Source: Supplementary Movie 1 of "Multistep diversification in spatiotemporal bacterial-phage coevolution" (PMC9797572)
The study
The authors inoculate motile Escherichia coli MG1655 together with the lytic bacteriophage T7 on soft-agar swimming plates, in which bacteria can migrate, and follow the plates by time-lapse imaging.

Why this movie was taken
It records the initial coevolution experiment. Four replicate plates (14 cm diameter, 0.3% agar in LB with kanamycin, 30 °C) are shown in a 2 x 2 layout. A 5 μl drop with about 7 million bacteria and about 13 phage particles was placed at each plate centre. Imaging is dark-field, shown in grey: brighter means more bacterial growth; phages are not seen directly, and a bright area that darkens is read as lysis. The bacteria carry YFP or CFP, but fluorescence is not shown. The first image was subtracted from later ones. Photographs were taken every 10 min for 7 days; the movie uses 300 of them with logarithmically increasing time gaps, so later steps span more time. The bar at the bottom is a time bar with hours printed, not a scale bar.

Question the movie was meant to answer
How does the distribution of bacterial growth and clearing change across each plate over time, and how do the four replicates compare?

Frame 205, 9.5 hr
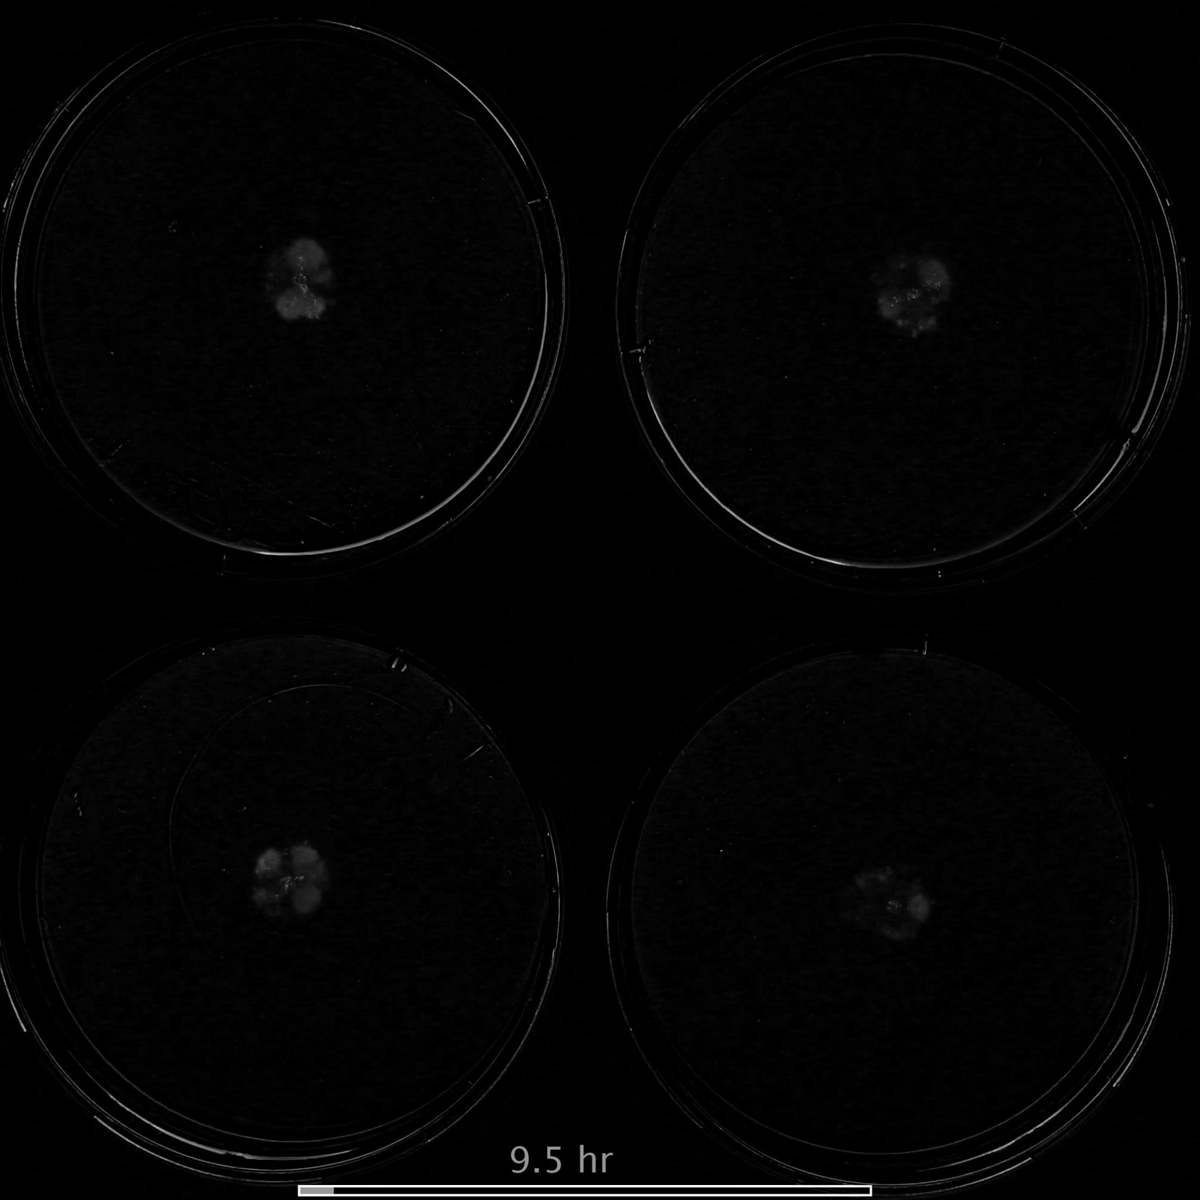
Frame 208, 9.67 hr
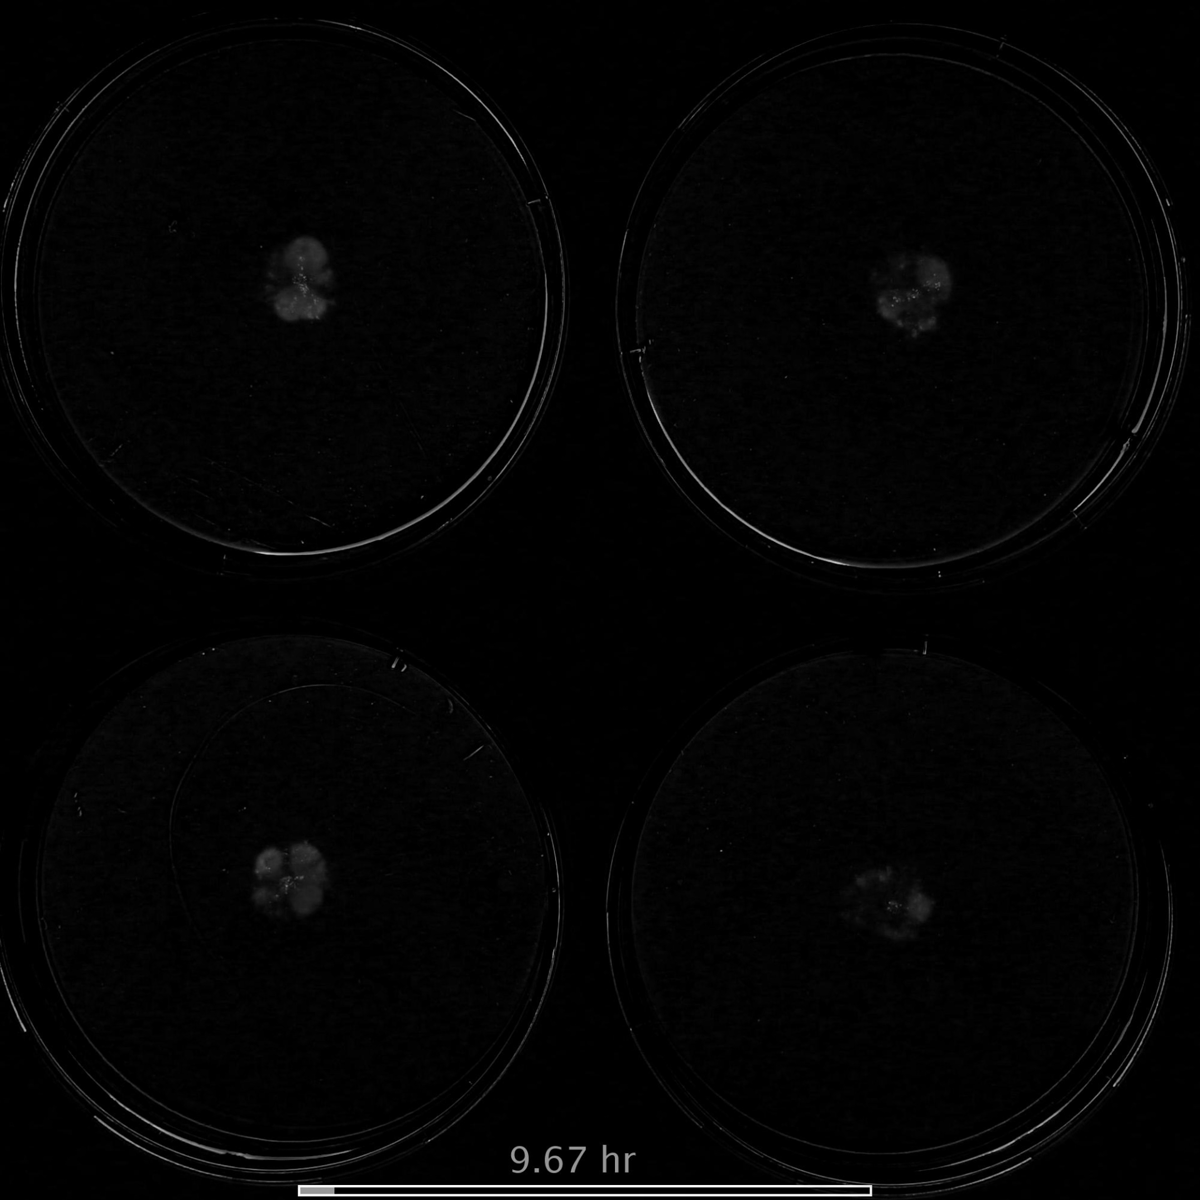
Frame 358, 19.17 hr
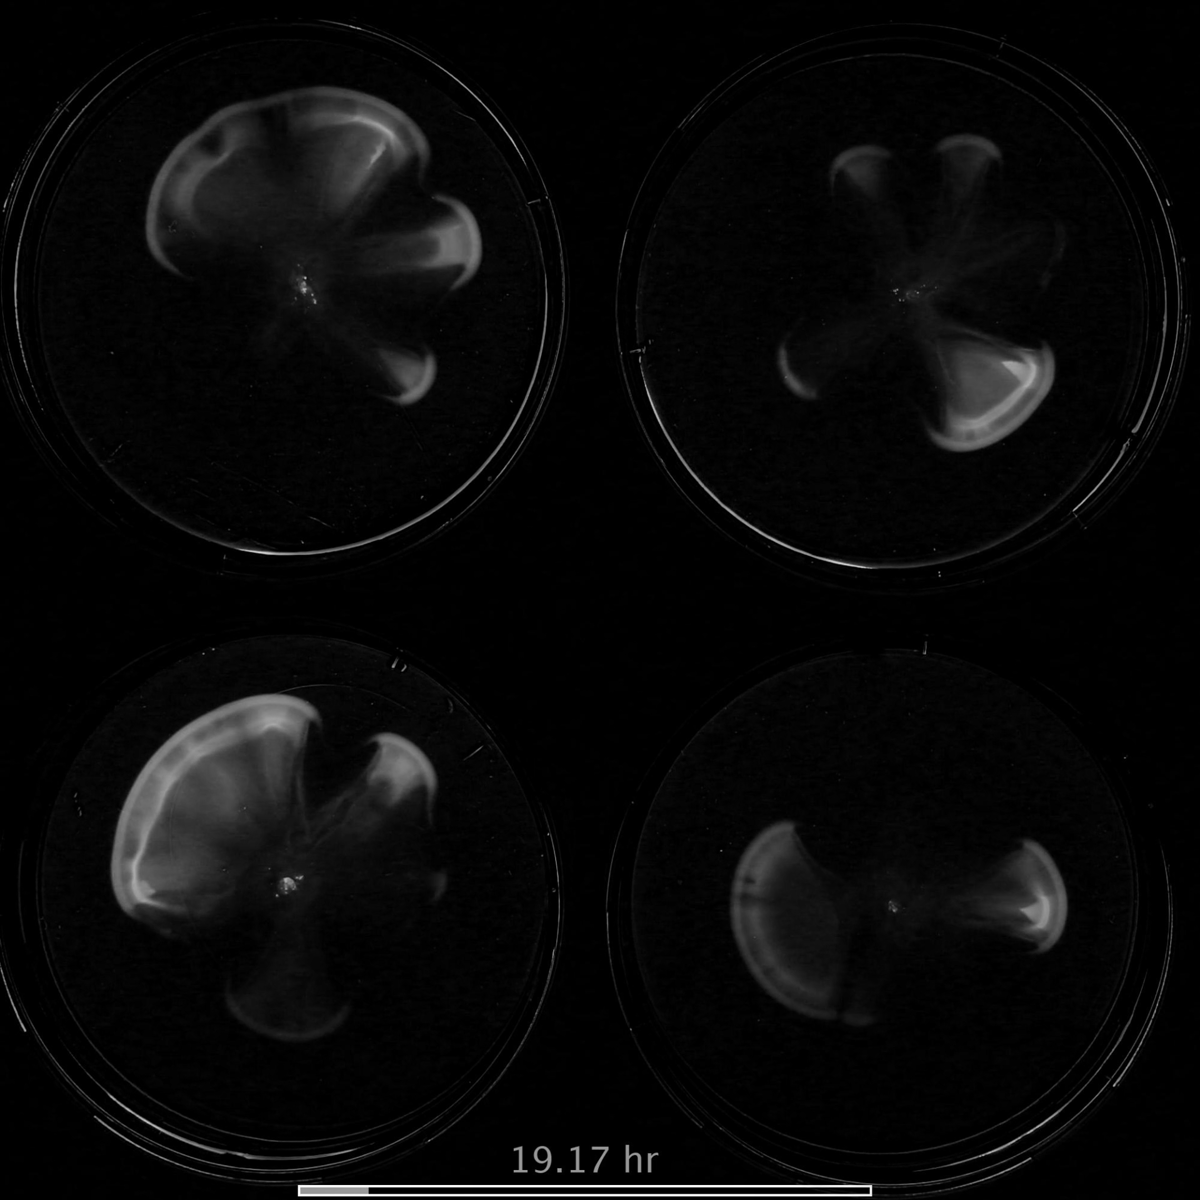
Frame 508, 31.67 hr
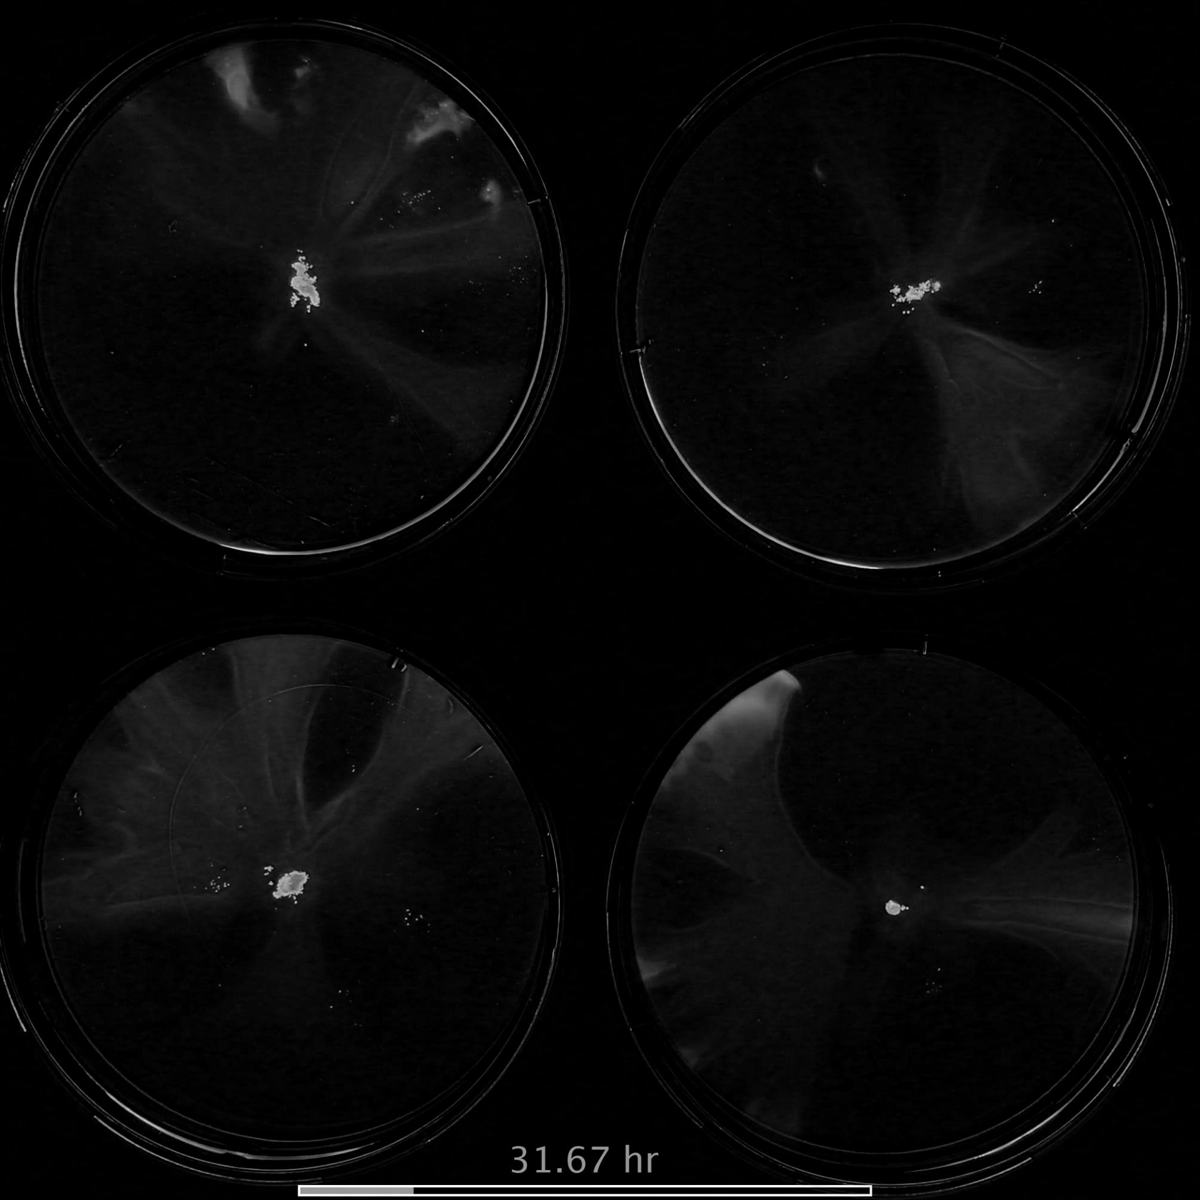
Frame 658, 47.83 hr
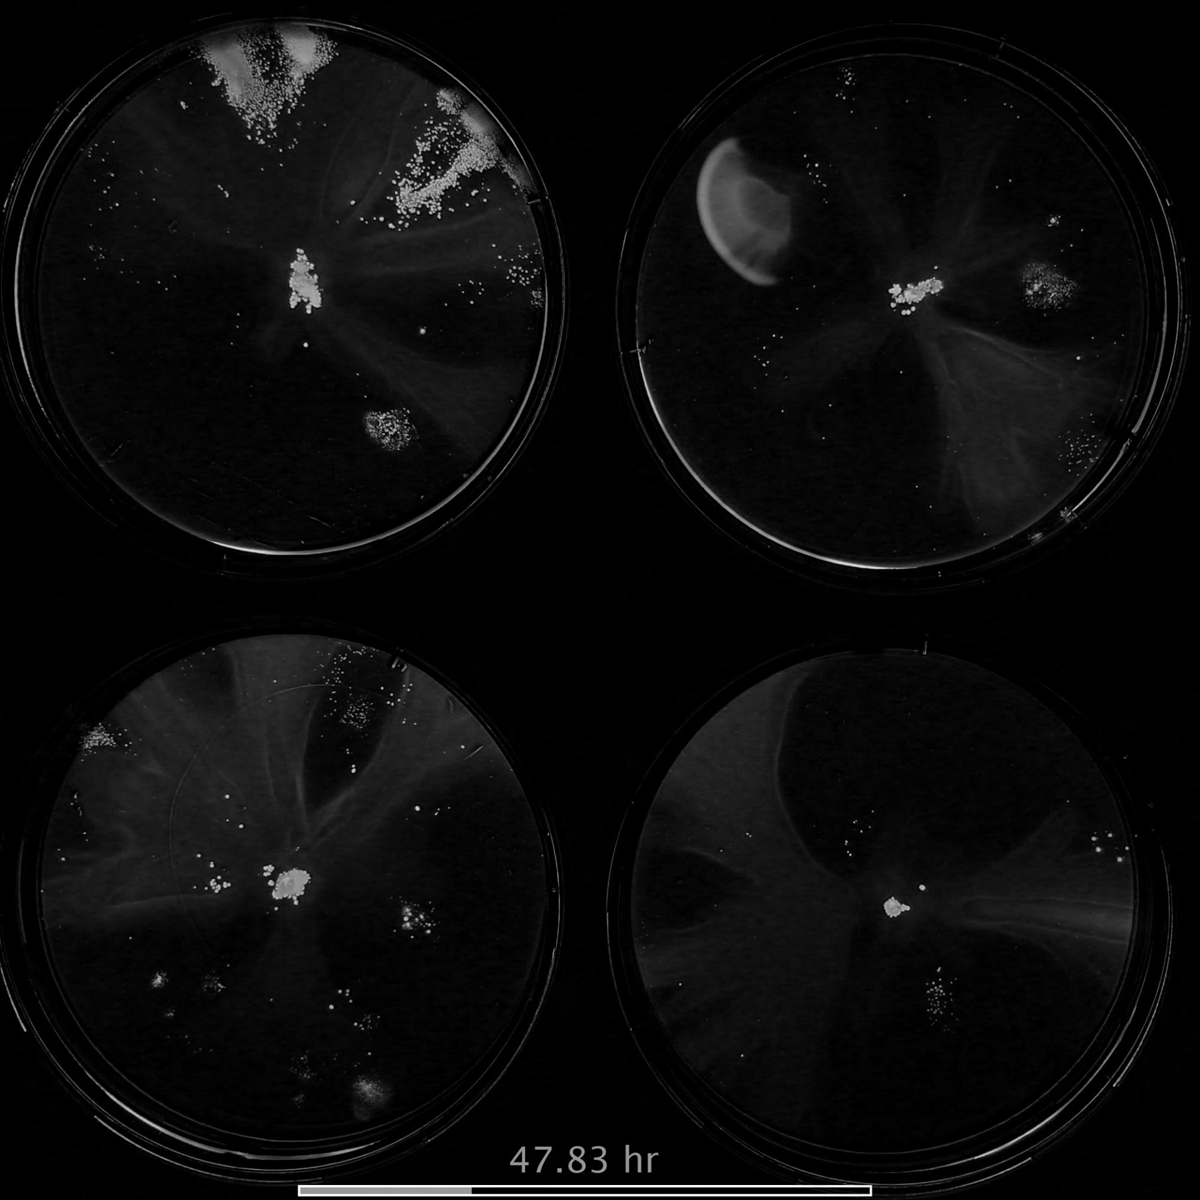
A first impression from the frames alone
The swarm front breaks into a near-regular comb of bright fingers and dark notches. Seen: the broad lower-left front is nearly continuous at 18-19 hr, then shows a row of narrow dark notches at similar spacing by 20.67 hr and becomes lobes by 23.33 hr. The lower-right left fan later forms a comparable row of short bright fingers and dark stripes along the wall (23.33-28.83 hr). Independent random phage arrivals should give irregular spacing. Inference: a front carrying T7 may have an instability with a preferred wavelength, set by phage diffusion, infected-cell swimming and lysis time. Alternatively, evenly spaced notches could be chance, or the radial projection of a few earlier infections. The notes mention notches but not their spacing.

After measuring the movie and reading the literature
Scattered lysis holes notch the advancing bacterial front
Dark holes, probably patches of virus-killed bacteria, open behind the edge of the spreading bacteria and cut it into lobes, but their distances are uneven, so the comb look gives no evidence of a built-in spacing rule.

The tests that would prove the cause, imaging phage and changing agar or lysis time, cannot be run on these movies. What can be tested is whether the notches are real and whether they are evenly spaced.

Motile E. coli spread as fans with a bright rim. Between about 17 and 29 hours the rims become cut by dark notches, on 4 of 4 plates. In polar view many begin as dark holes inside the band behind an intact rim: 17 of 22 passed this test, one marginally, and 5 did not. Nine of 22 could be followed outward at nearly constant angle; the others merged, drifted or were lost. On 4 of 4 no-phage plates the band is smooth, at most 0.016 variation against 0.44-0.60 in the notched fans. Phage lysis is therefore the natural reading, though it is inferred. The second-round plates showed no such row by eye.

Regularity fails in both named fans. Lower-left gaps are about 33, 8, 8.5 and 10 mm; lower-right gaps run from about 7 to 29 mm. Their variation is what random placement gives (p = 0.49 and 0.12; 0.74 and 0.28 with a 4 mm minimum distance). A comb with 15% jitter would nearly always be detected, one with 35% only half the time, so strong order is excluded and weak order is not.

Some measurements point the other way. Lower-left notches appear within about two hours, although lower-right ones appear one by one over about 7.5 hours. With all founding notches counted, lower-right gives p = 0.036 without a minimum distance. Pooled over four plates the gaps are more even than chance (p = 0.007), fading to 0.07-0.11 with a 4-5 mm minimum and driven by upper-left, which has four notches. Early dimming precedes notches in two plates but is broad and marginal at the notch angles.

The best account, at about 75%, is separate lysis foci stretched by the moving front, without a preferred wavelength. Whether the foci are independent is untested. The paper shows a notched fan in Fig. 1b and reports infection following bacterial waves, but I found no spacing analysis in the text read or in Fig. 1 and Supplementary Figs 1, 3 and 4. Travelling T7 clearance zones are known from PMC13685945 and frozen sectors from PMC7108739. The closest co-inoculation study could not be opened. This is a many-focus case of a known kind.

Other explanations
1. Front instability with a preferred wavelength (about 7%). For: LL onsets within about 2 h, three similar LL gaps, UL evenness (p about 0.02, four notches). Against: CV 0.49-0.70 in the named fans, gaps of 5-33 mm, one-by-one appearance in LR.
2. Radial projection of earlier infections (about 25% as a contributor to some notches; compatible with the best explanation). For: in LL and UL the band at frames 301-361 correlates with the later notched profile (0.53-0.69 and 0.56-0.89). Against: in LR it is 0.02-0.17 up to frame 343 (rising to 0.30-0.41 at 352-361); in UR it is not significant; at the notch angles the early dip is marginal in LL (p 0.05-0.22 at frame 301) and absent in UL at 301 (0.30-0.50), clear at the finer scale only from about frame 337.
3. Agar, plate or illumination feature (<2%). Against: 9 of 22 notches followed moving outward with the front, and 4 of 4 no-phage plates are smooth.
4. Subtraction or display artefact (<2%). Holes grow over consecutive distinct frames.
5. Bright fingers are phage-resistant bacteria (about 5%). Not tested; most lobes later fade.

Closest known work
NEAREST OPENED: PMC13685945 (2026; passages). E. coli with T7 or T4 on soft agar; a clearance zone invades the front, narrows and travels with it. Same: T7 clearance carried by a chemotactic front. Differs: a placed phage inoculum rather than many spontaneous foci, and no spacing statistics in the passages read. It notes that infections from low densities should vary, citing Bergamaschi & Mitarai 2026 on irregular infection fronts.
PMC7108739 (Li 2020; passages opened): one phage spot gives a sector-shaped lysis zone with straight, frozen radial boundaries. Differs: single placed spot.
PMC13674483 (2026; passages opened): T4 and chemotactic fronts in hydrogel; no notch pattern in the passages read.
NOT READ: Ping et al. 2020 (PMC7368025, not in the open collection), co-inoculated phage and motile E. coli, possibly the closest; Bergamaschi & Mitarai 2026 (not found).
LEFT AS NEW: only a count of several spontaneous notches per fan and a test of their spacing, which found no clear order.

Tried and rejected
Fixed-threshold onsets failed for LL 107 and UR 338 (flagged from frame 301) and are not used. The first no-phage run had wrong centres on three plates; replaced by a check. Precursor correlations that looked strong in LL and UL weakened at the notch angles alone. The regular run of three LL gaps alone was rejected as cherry-picking. Automatic angle tracking jumped between notches in several cases (UR 284 to 243, UL 138 to 166) so only 9 of 22 tracks are used; my earlier statement that all notches keep their angle was too wide. Searches for a published notch spacing in phage-infected swimming fronts found none.

